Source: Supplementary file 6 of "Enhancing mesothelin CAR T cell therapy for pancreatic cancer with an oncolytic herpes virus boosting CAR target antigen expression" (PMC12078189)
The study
The authors built an oncolytic herpes simplex virus 1 carrying the human mesothelin (MSLN) gene in place of both γ34.5 genes (HSV-MSLN), and test it together with mouse T cells carrying a chimeric antigen receptor (CAR) against human MSLN, in mouse pancreatic cancer cells and tumours.

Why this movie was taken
It is one of a set of co-culture time-lapses comparing conditions. The file has no descriptive caption; from the text order it should be the culture with both virus and MSLN-CAR T cells. KPC mouse pancreatic cancer cells expressing RFP (red) were infected with HSV-MSLN at MOI 0.5; 24 h later MSLN-CAR T cells were added at 1:1. Red reports the cancer cells; T cells are not red. The CAR construct also encodes GFP, but no green channel is displayed. Single panel, red over a grey transmitted-light image, 20X objective, 37 °C. One image per hour for 36 h; the printed clock runs 00:00 to 00:36, read here as hours. Scale bar 100 µm.

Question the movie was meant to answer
What happens over time to the red area of infected cancer cells when MSLN-CAR T cells are present?

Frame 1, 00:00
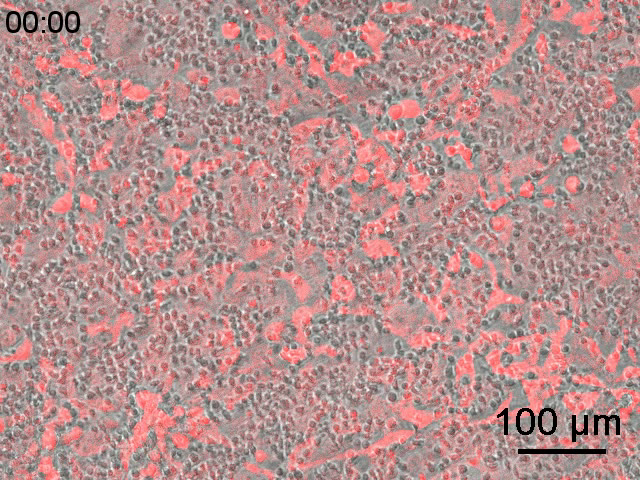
The cancer cells here have been given a target they can be killed for. HSV-MSLN carries human mesothelin into KPC cells, and infected cells should display it on their surface, where the CAR can bind it; another oncolytic HSV made tumour cells targets for CAR T cells in this way (PMC9638445). CAR binding normally triggers T cells to release perforin and granzymes and to secrete cytokines such as IFN-γ. The virus can also kill its host cell. Without γ34.5, HSV-1 counters the PKR-driven shutdown of protein synthesis poorly, so its replication is attenuated. At MOI 0.5, roughly 40% of cells would be infected in the first round, so later killing may depend on viral spread or on bystander effects.

At the start, the KPC layer still covers most of the field. Strongly RFP-positive cells, spread, spindle-shaped or branched, lie among broad, pale areas that may hold low-expressing cancer cells, although the faint haze there could be background alone. Some bright cells are already rounded, which could reflect infection, division or early death. Small, round, RFP-negative cells up to about 10 µm across are spread densely over the layer, many touching cancer cells but few in obvious clusters. They are T cells in all likelihood, as the companion cultures given no T cells lack them. Contact is thus established, but neither mesothelin nor CAR engagement is visible. Loss of RFP area will report cancer-cell loss without by itself separating T-cell killing from viral lysis.

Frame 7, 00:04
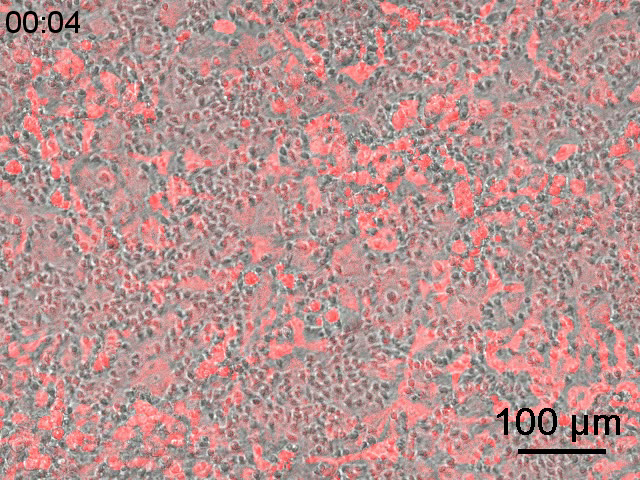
Some of the strongly RFP-positive cancer cells are now breaking down, while the layer as a whole holds. In the upper central group, spread cells round up and by about 2–3 h form a lumpy, refractile cluster. By 4 h many small RFP-positive bodies lie there among T cells, and the group near the lower left takes a similar course. This blebbing and fragmentation fits apoptosis, which granzymes delivered through perforin pores can trigger within hours. These cells are also more than 24 h into infection, so viral cytopathic effect could contribute, but the companion cultures with HSV-MSLN alone or with HSV-MSLN and mock T cells show no such wave of fragmentation over these hours. Recognition through the CAR is therefore the likelier trigger.

Many T cells have changed from round to elongated or teardrop-shaped, which suggests that they have attached and are crawling over the layer. Some crowd around the fragmenting cells, but contact alone does not prove CAR recognition.

RFP area has not fallen and has even risen slightly, probably because dying cells and their fragments keep RFP until their membranes rupture. It therefore lags behind death.

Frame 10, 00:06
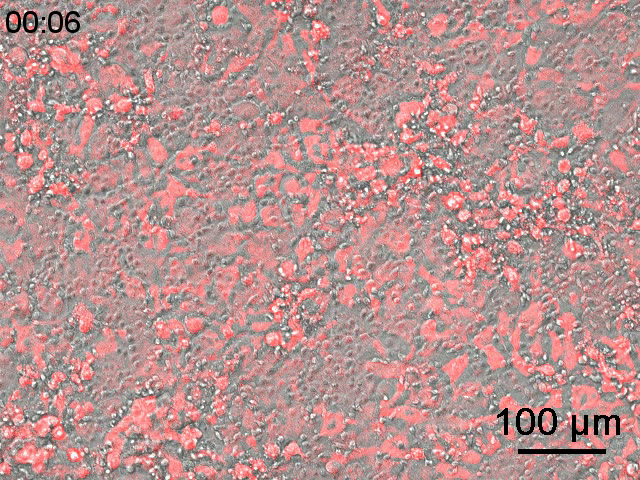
Cancer-cell death is spreading outward from patches rather than striking the whole layer at once. The upper central focus widens along its flank between 4 and 6 h, as spread and branched RFP-positive cells retract into rounded, lumpy bodies and small fragments. By 6 h another focus has formed near the middle of the field, while many cells toward the lower right remain spread. The patchiness could reflect clusters of infected, mesothelin-bearing cells, as HSV-1 commonly passes between neighbours. T cells may then be killing several adjacent targets in turn. Viral lysis could also make foci, but infected companion cultures without CAR T cells do not develop spreading ones in this period.

Small, RFP-negative, elongated cells, probably T cells, lie among the dying cells, while many others stay scattered over the surviving layer. A focus shift at 6 h exaggerates refractility and flattens the T cells, so neither their number nor their activation can be judged from it.

RFP still covers as much of the field as at the start: cells are breaking up faster than their fluorescent remains disappear.

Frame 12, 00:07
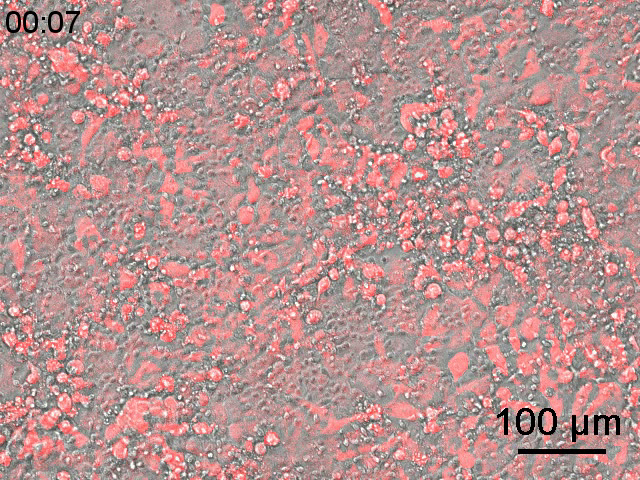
Death is moving from early blebbing into dismantling, and it is reaching cancer cells that were spared an hour ago. In the large upper central focus, crowded RFP-positive cells have separated into distinct spheres and small bodies, now forming a nearly continuous band toward the right side of the field. Such rounding fits loss of adhesion as the actin cortex contracts and caspases cut junction and cytoskeletal proteins, although HSV-1 also rounds its host cells. Toward the lower right, some spread cells have retracted amid new fragments, but others remain flat.

The compact focus near the middle has loosened and its bodies have partly moved away, so a focus need not grow steadily: dying cells can detach, and crawling T cells may push them aside.

Small RFP-negative round cells and debris fill the spaces between dying cells; fragments are hard to tell from T cells here, so local T-cell expansion cannot be claimed. Flat cells persist between foci, and overall RFP area is still about what it was at 0 h, so widespread rounding has not yet become net loss.

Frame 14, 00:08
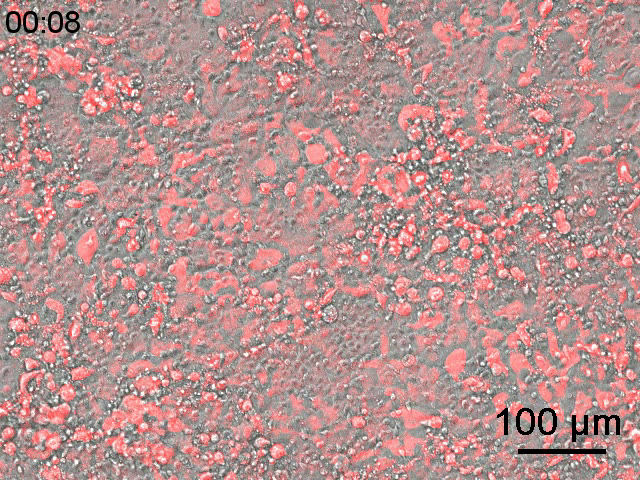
Cancer-cell death is now progressing at two stages at once: new patches are starting while the oldest focus disintegrates further. Near the top centre, where many RFP-positive cells were spread an hour ago, there is now a loose group of rounded, lumpy cells and small fragments. Along the left side, several spread cells have given way to lobed or granular bodies. These separate new sites argue against a single advancing front and suggest that susceptible cells are scattered, probably according to where infection and mesothelin expression took hold.

In the upper central focus and its band, many distinct RFP-positive spheres have been replaced by smaller bodies interspersed with RFP-negative ones. This fits late apoptotic breakup and perhaps some membrane rupture releasing RFP, though drifting remains could also thin the signal locally.

Large spread cells persist in the centre and lower right, so killing is incomplete, and overall RFP area has not yet fallen below its starting level. A single dying cell does not show whether T cell or virus killed it, but the companion cultures infected without CAR T cells do not break up like this at this stage.

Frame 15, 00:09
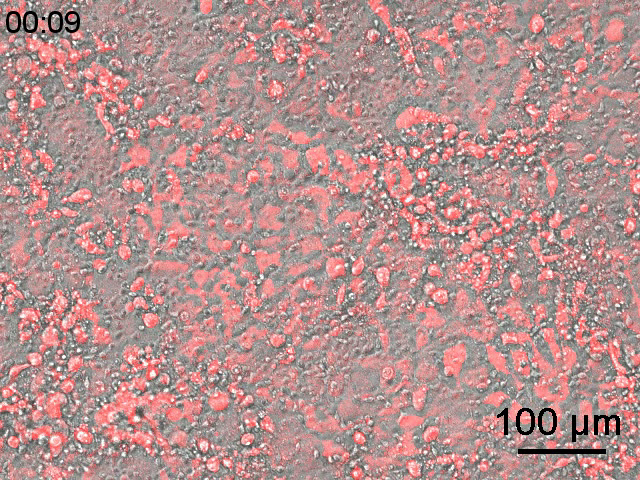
Dying cancer cells on the lower left are contracting and being gathered into clumps, rather than simply breaking up where they lay. Over this hour, scattered RFP-positive cells there give way to a lumpy aggregate studded with small refractile bodies, beside smoother ground with little RFP. Neighbours that keep some junctions while losing their grip on the substrate would pull together this way. Crawling T cells may add to it, and HSV-1 can itself make infected cells clump or fuse.

Just above, a large, smooth, spindle-shaped cell has gone. Lumpy RFP-positive bodies now lie around a knot of small RFP-negative ones near its former position. That fits rapid collapse beside T cells, but at one frame per hour it could also have detached or moved.

Flat cells persist in the centre and lower right, so susceptibility remains uneven. Clumping shrinks RFP-covered area without destroying RFP, so some local area loss reflects retraction and not completed lysis.

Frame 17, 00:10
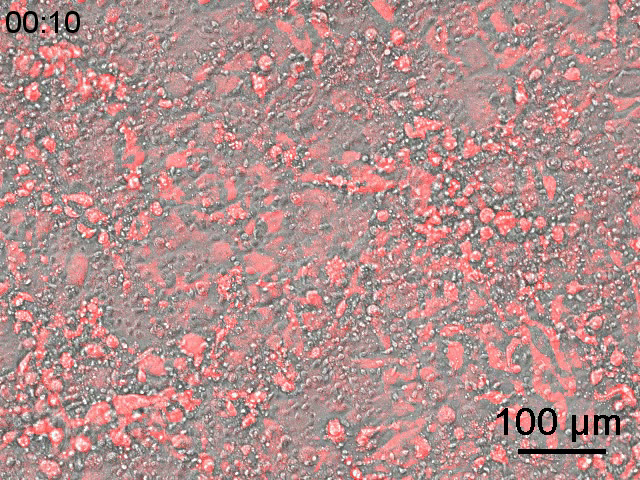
Death has now reached the centre of the layer, where flat cancer cells had been holding out. Several of the smooth RFP-positive patches there have gone within the hour, leaving several grape-like clusters of small RFP-positive bodies between the flat cells that remain. Such rosettes fit apoptotic blebbing, in which caspase-activated ROCK1 drives actomyosin contraction and pushes membrane out around a collapsing cell. At the edge of the upper central focus, a large smooth cell has become lumpy, and nearby RFP-positive material now forms a strand studded with small bodies, probably cells being pulled together as they lose attachment.

The centre's earlier survival therefore looks partly like delay, not resistance. Later infection, later mesothelin display or later T-cell arrival could each explain it, and IFN-γ or viral lysis may contribute. RFP area in the centre has fallen by only about a tenth in this hour, through retraction as well as loss. Spread, branched cells toward the lower right still hold on, so clearance remains incomplete.

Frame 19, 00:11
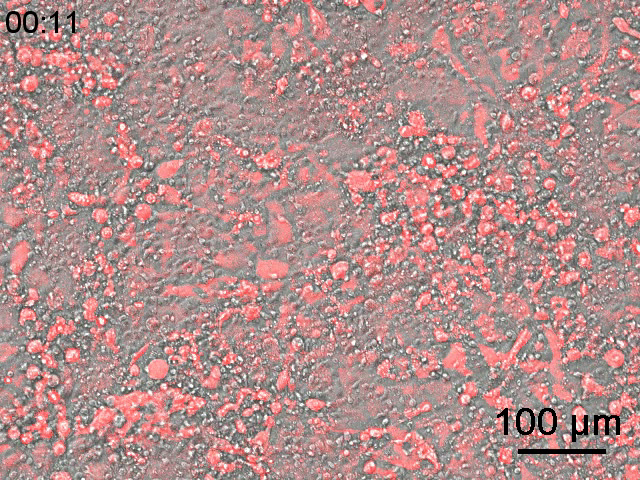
The lower-right holdouts are now losing their hold too. The branched RFP-positive cells that formed an interconnected group there an hour ago are reduced to a few separate, shorter bodies, with lumpy fragments and small RFP-negative round cells between them. Loss of cell-cell contacts and retraction of processes fits early apoptotic detachment, but HSV-1 also disrupts junctions and the cytoskeleton. Between this group and the upper central focus, more of the layer is now granular debris, so the two dying regions are starting to merge.

Near that focus, the studded strand seen at 10 h is gone and a compact, lumpy cluster lies near its former end, consistent with the proposed contraction.

Survival remains uneven: flat cells with long, thin processes are still attached at the upper right, and several smooth ones remain in the centre. They may be uninfected, mesothelin-poor or simply not yet attacked. RFP is increasingly held in rounded remains, so its area still understates the damage.

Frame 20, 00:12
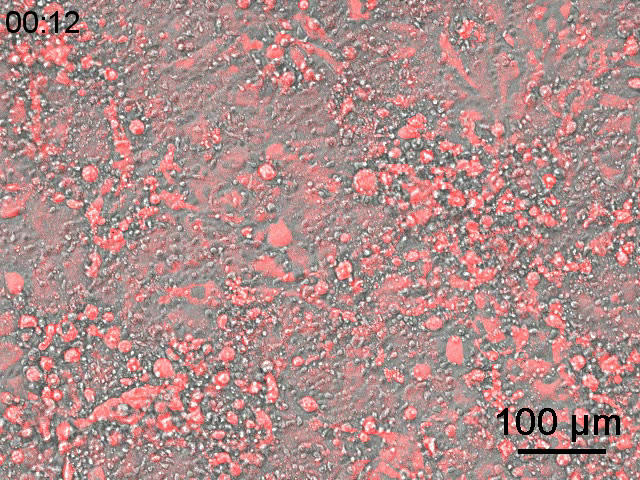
The spread cancer cells of the lower-right group are collapsing, while those at the upper right largely hold on. In the lower right, the long RFP-positive cells and the V-shaped pair are replaced by short, smooth remnants and lumpy bodies, and a broad polygonal cell nearby has probably narrowed into a compact block. These pieces still hold RFP, so their membranes are probably largely intact: adhesion and cytoskeletal support are failing before the cell contents escape.

At the upper right, long processes and flat cells are still present, some fainter, with a new lumpy RFP-positive cluster among them. Death has therefore begun there without taking most of the group.

On the left, a smooth spindle cell is no longer evident near a chain of lumpy bodies interspersed with small RFP-negative cells, probably T cells. A few smooth cells persist in the centre and lower left. Left of centre, a flat cell surrounds a hollow without RFP, perhaps a vacuole or an enclosed cell. Death remains asynchronous, and the movie alone does not exclude viral lysis.

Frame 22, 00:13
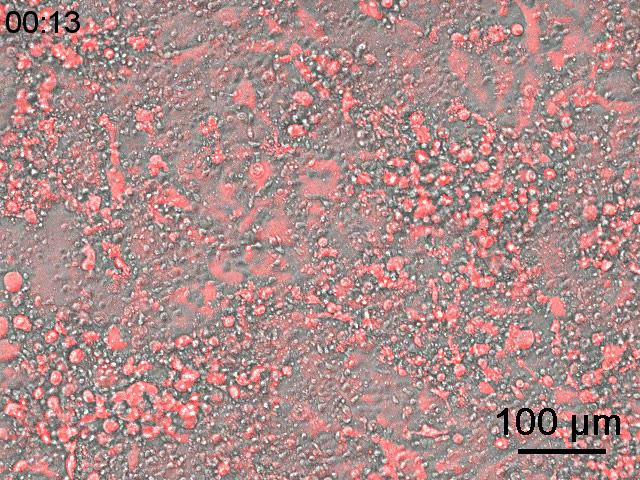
Cancer cells in the dying areas are losing their last attachments, while another set of cells remains firmly spread. In the lower-left focus, the long RFP-positive strand has broken into a compact, lumpy cluster. This fits contractile collapse after adhesion fails, as proposed at 9 h. On the left, a broad flat cell, a large round body and much of a lumpy chain are gone, leaving short remnants beside a smooth clearing, while another large round body stays in place. Such remains could have ruptured and released RFP, or detached and drifted away. The compact block in the lower-right group is also no longer at its site, and the remaining RFP there is mostly in small, separate bodies.

At the upper right, broad flat cells and long processes are plain, and several smooth cells also stay flat in the centre. They may be uninfected, mesothelin-poor or infected later. Total RFP area now drops clearly for the first time, to roughly seven-eighths of its starting level. Companion cultures infected without CAR T cells gain RFP area over the same hours, so viral lysis alone is an unlikely cause.

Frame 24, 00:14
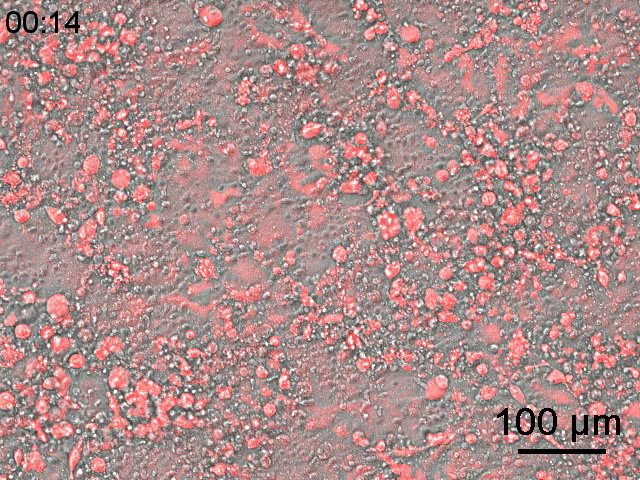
The dead and dying cancer cells of the upper central focus are coming off the layer, and more cells that were still spread an hour ago are starting to round up. Within that focus, a crowd of RFP-positive spheres gives way to open ground holding low-lying material, and the remaining bodies lie mostly along its right and lower flanks. Failed adhesion would let contraction, crawling T cells or medium flow shift them, so this local RFP drop is probably displacement as much as lysis.

At the upper right, the long processes have shortened and new lumpy strands lie among the cells, but several broad cells remain spread, so that group is being lost piecemeal. On the left, a spindle-shaped cell is replaced by large round bodies near its site, and a large, rounded RFP-positive cell appears at the lower right. Such smooth, RFP-retaining cells could be early in T-cell-induced death, but HSV-1 rounding, or for a few mitosis, would look alike. In the centre, flat RFP patches shrink further.

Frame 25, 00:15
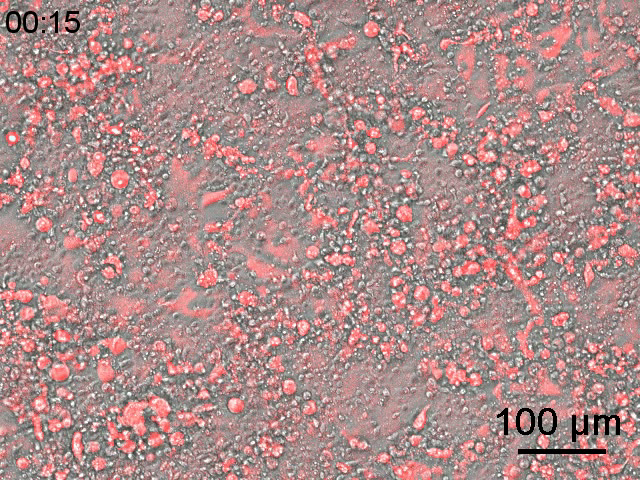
Blebbing cancer cells are now being dismantled or shed within about an hour, while cells in other places still keep a grip. Between the centre and the lower-right group, two large, grape-like RFP-positive cells are gone, leaving smaller bodies among crowded, refractile, RFP-negative cells and debris. Secondary rupture of apoptotic cells would release RFP this way, but lifting off or being pushed aside by T cells would look the same. The large rounded cell at the lower right has also left its site, with no clear daughter pair, so its fate stays open.

On the right, some remains that lay as separate bodies now form a long, lumpy strand beside a tapered cell already present an hour ago, probably dying cells still linked and pulled under tension. The lower-left cluster has drawn into a tighter horseshoe, consistent with continued contraction.

Broad RFP-positive cells remain plain at the upper right. With these and several flat cells in the centre, clearance remains partial.

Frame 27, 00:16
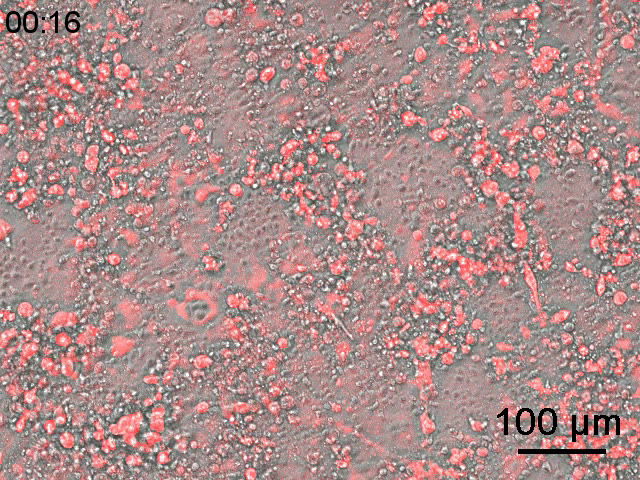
Dying cancer cells are now being gathered into dense bands and clumps, clearing the ground between them. In the centre and toward the right, scattered RFP-positive spheres give way within the hour to a smooth clearing bordered by crowded remains, and smaller clearings appear elsewhere. Cells that stay linked while losing substrate adhesion would contract this way, with T-cell crawling perhaps helping. So many bodies moving at once also allows for medium flow, so the local RFP drop is partly redistribution.

The clearings hold many small, dark, round dimples, probably T cells flattened on or under what remains of the layer. Nuclei of a virus-fused syncytium are less likely at about 8 µm, but not excluded.

At the upper right, lumpy clusters now lie among the broad cells, which look fainter but can still be made out. Left of centre, the flat RFP-positive cell with a hollow, seen near this site since about 12 h, has become a clear ring around dark round bodies, which could be T cells or vacuoles.

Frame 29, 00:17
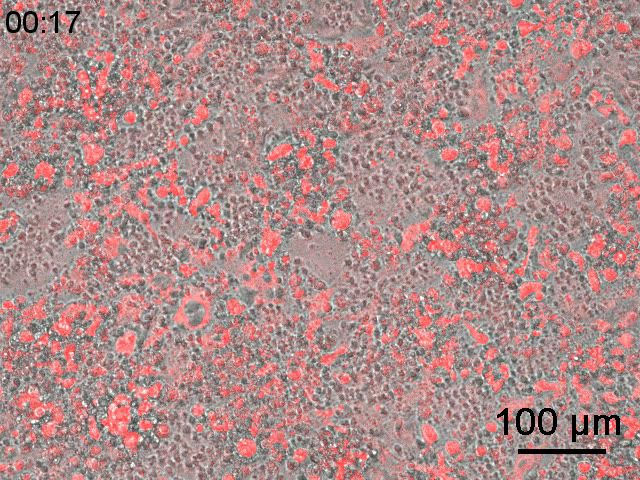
The small, dark dimples in the clearings now look like separate round cells rather than nuclei within one fused sheet, which strengthens their identification as T cells. A focus change brings them out: RFP-negative or faintly tinted cells, about 8–10 µm across, are packed over much of the layer. This sudden appearance therefore cannot be read as a burst of T-cell division.

Dying cancer cells and debris continue to shift. A nearly cell-free patch has opened near the centre where small bodies lay an hour ago, and an RFP-positive strand below the lower-right group is gone. Detachment or medium flow could do this within an hour, as could T cells moving material.

The ring-shaped RFP-positive cell is rounder but still attached. The dark bodies inside look larger than the surrounding T cells, so I now favour vacuoles, engulfed cells or RFP-poor nuclei. A neighbour shows similar hollows. The focus change makes RFP area appear to rebound over this hour, but it remains about a fifth below its starting level, so net loss of RFP-covered layer is established. Faint, broad cells remain at the upper right.

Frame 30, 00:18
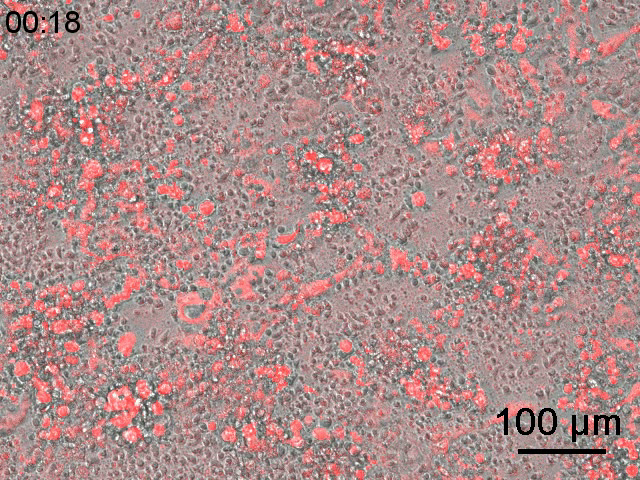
Dying cancer cells continue to gather into compact clumps, widening the ground between them. Toward the lower right, many scattered RFP-positive bodies have left an area now filled by small round and teardrop-shaped RFP-negative cells, probably T cells crawling on the layer. A clearing also opens beside the ring-shaped cell, while the one near the centre partly fills. This two-way change fits loose remains being shifted by crawling cells, contraction or medium flow, so local RFP loss is still not a measure of lysis.

The ring-shaped cell remains attached, but its round hollow with two dark bodies has become a lens-shaped cavity, with another dark body at its rim. Such remodelling favours a vacuole or an enclosed cell over stable nuclei, though neither is proven.

Broad cells are distinct at the upper right, and elongated RFP-positive cells lie in the centre, so some cancer cells still hold on.

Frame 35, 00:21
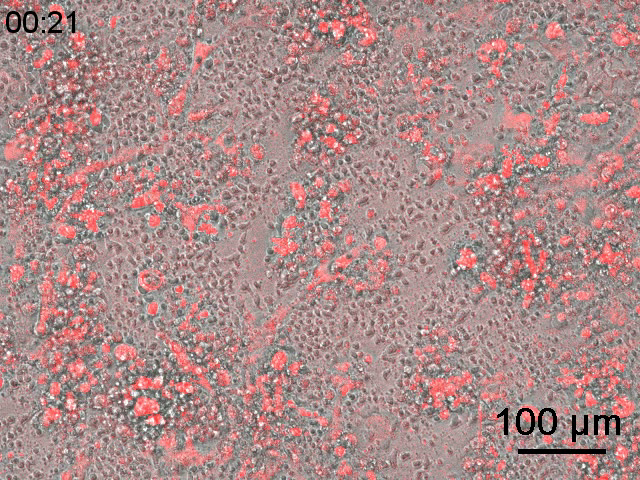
The culture is separating into compact islands of dying cancer cells and open ground occupied by small round or teardrop-shaped RFP-negative cells, probably T cells. Left of centre, scattered RFP-positive bodies and spread remnants give way to a broad clearing. At 19 h a thin, lumpy strand stretches across this area; by 20 h it is gone, with separate clumps nearby. This supports remains being linked under tension until an attachment fails, though T-cell crawling or medium flow could also move them.

The large ring-shaped cell has left its site by 19 h. Smaller rings appear nearby later but cannot be matched to it, so its collapse or detachment remains unresolved.

T cells look more continuous across the clearings, which could reflect uncovering, migration or division. RFP area has fallen locally, while the islands remain bright, so redistribution still contributes. A long, tapered cell at the upper left and faint broad areas at the upper right suggest that some cancer cells remain attached.

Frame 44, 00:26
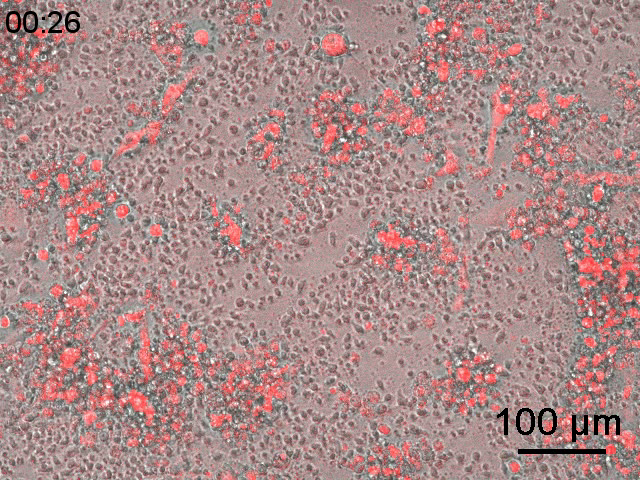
The cancer-cell remains are now pulling into a few dense islands, and RFP-covered area falls by about a fifth over these five hours as the ground between them opens. On the right, scattered RFP-positive bodies condense between about 23 and 25 h into a thick band. A long RFP-positive thread joins the central clump to the lower-left mass at 23 h but is gone by 24 h, again fitting linked remains under tension. The islands stay bright, so contraction explains part of the area loss, alongside probable rupture or detachment.

The lower-left ring-shaped cell opens into a crescent by 23–24 h and is lost among debris by 26 h. That fits a collapsing vacuole or cavity better than stable nuclei.

Probable T cells occupy the clearings but become sparser in places, so expansion is not evident. The faint haze between them shows no cell borders and is no evidence of surviving layer. A spindle-shaped cell at the upper left and a tapered one at the upper right remain spread. Companion cultures with HSV-MSLN alone or with mock T cells keep a largely spread layer at this time, although their RFP area has started to slip since about 23 h. The virus may therefore be adding late damage, but the loss seen here needs CAR T cells as well.

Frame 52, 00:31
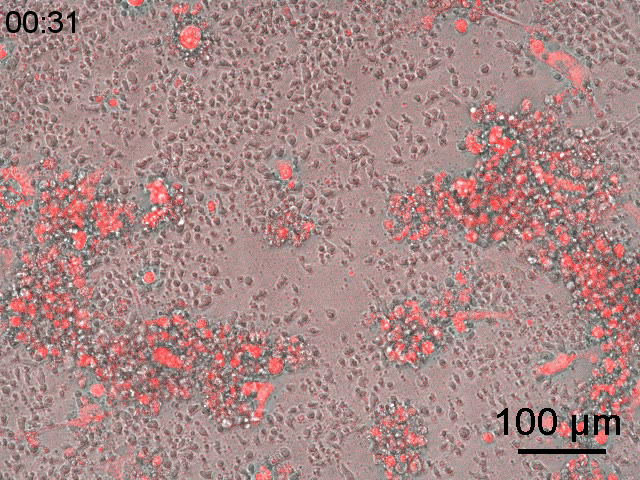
The dying cancer cells are now coalescing, so that scattered islands become two large masses around open ground. The central clump first compacts, then moves roughly 100 µm toward the right between 27 and 28 h and fuses with the band there by about 29–30 h. On the left, the island and the lower-left mass close into a thick arc. A small clump near the centre shifts right while the lower-right one shifts left and upward, so uniform flow or stage drift cannot explain this. Contraction through remaining adhesions is likelier, probably helped by crawling T cells. The masses contain many RFP-negative, refractile bodies, which could be trapped T cells or ruptured cancer cells.

RFP area therefore falls again, partly by packing. The upper-right tapered cell is gone by 27 h, and the upper-left spindle is reduced to a lumpy cluster by 31 h. A few other cells remain elongated on the right, one with a long process, so clearance is incomplete. Probable T cells persist in the clearings without evident expansion.

